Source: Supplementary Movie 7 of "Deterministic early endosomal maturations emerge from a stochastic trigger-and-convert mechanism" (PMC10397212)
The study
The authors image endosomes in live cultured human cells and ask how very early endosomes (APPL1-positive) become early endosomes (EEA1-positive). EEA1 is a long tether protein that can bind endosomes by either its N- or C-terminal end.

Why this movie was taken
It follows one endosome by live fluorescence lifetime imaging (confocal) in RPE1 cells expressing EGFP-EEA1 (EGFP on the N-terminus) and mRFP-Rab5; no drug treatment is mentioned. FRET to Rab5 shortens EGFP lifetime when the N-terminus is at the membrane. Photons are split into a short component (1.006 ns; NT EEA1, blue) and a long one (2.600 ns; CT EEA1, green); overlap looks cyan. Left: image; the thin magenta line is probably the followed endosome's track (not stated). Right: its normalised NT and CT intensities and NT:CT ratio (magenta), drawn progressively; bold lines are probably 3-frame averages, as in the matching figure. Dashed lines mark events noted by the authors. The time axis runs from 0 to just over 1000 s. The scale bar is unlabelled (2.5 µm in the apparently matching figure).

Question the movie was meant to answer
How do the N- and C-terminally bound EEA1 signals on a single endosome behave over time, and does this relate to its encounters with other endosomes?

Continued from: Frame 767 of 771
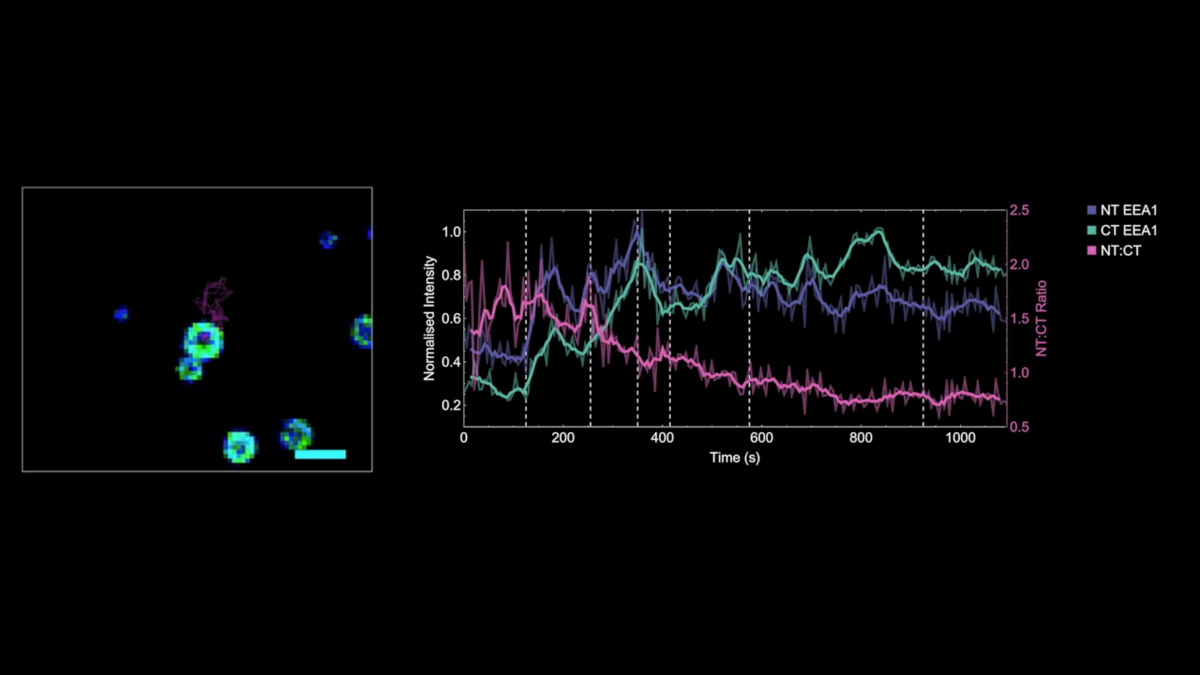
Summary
EEA1 can hold an endosome by its Rab5-binding N-terminus or its PI3P-binding C-terminus, and this endosome gradually shifted its balance toward the C-terminus. For about 120 s it leaned to NT, with a normalised ratio near 1.4–1.8. It held a small partner from about 90 to 145 s, around the first marked event at 125 s, and released it apparently intact. It recaptured it by about 200 s and absorbed it by the second event at 255 s, then took in another near 270 s. By 350 s NT had peaked near 1.0, CT had reached 0.85 and the ratio was about 1.15, with two brief touches around the third event. A partner joined near 410 s, and the ratio passed 1 at about 490 s. A small lobe was taken in near 575 s, and two joined compartments became one large ring by about 730 s, as the ratio fell to about 0.73. A last partner touched, left, docked near 920 s and stayed distinct to the end, with the ratio level near 0.75–0.8. CT finished about 2.5 times its starting level, while NT also ended above its start. The shift therefore came mainly from CT gain. Plotted NT falls after 350 s, but displayed NT over the whole, growing body does not, so dilution may explain that fall. PI3P accumulation is the likely driver but was not imaged.

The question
The movie answers partly. It clearly shows CT rising relative to NT on one followed endosome (frames 197, 389 and 581), before levelling off (frame 767). Over the first 700 s the largest neighbour dimmed in both signals without this shift, which argues against drift or bleaching alone. The link to encounters is suggestive. Every marked event has a visible contact, CT rose alongside the early ones, and most of the decline came before 600 s, when encounters were frequent. A later step, from 0.88 to 0.73 between 700 and 760 s, coincided with the compartments becoming one ring and a faint punctum reaching it. However, the first and third events were largely touch-and-release, the plotted rise at the first was not matched by a brighter body, and the last contact changed the ratio little. One endosome cannot separate encounters from elapsed time. The two signals each peak near 1, so a ratio of 1 need not mean equal molecule numbers, and fusion itself is inferred from shape.

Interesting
First, early contacts were accompanied by NT bursts, whereas later ones were not. Mature membrane may convert or dilute incoming N-terminally bound EEA1, or later partners may simply bring less. Confidence is low, since the first burst is not clear in the images. Many encounters could be aligned in time and sorted by partner brightness and starting ratio, with a PI3P probe added.

Second, CT rose only some 50–60 s after the fourth contact, although that partner was NT-rich. This could be the time needed for PI3P synthesis and FYVE recruitment, though the body also rounded up then. Confidence is low, from one event. Imaging a PI3P probe alongside, with and without VPS34 inhibition, would test it.

Third, contacts were reversible, and the last partner changed too. The first partner left and returned; the last parted from the rim and came back several times over about 200 s, while its CT rose about threefold and its balance approached that of the larger endosome. EEA1 may hold endosomes long before they fuse, and contact may help a partner convert without full fusion. Confidence is moderate for reversible contact and the partner's CT gain, low for the mechanism, since blurred light from the rim and changes of focus may contribute. Content-mixing dyes, super-resolution imaging and EEA1 end-binding mutants at endogenous Rab5 levels would help.

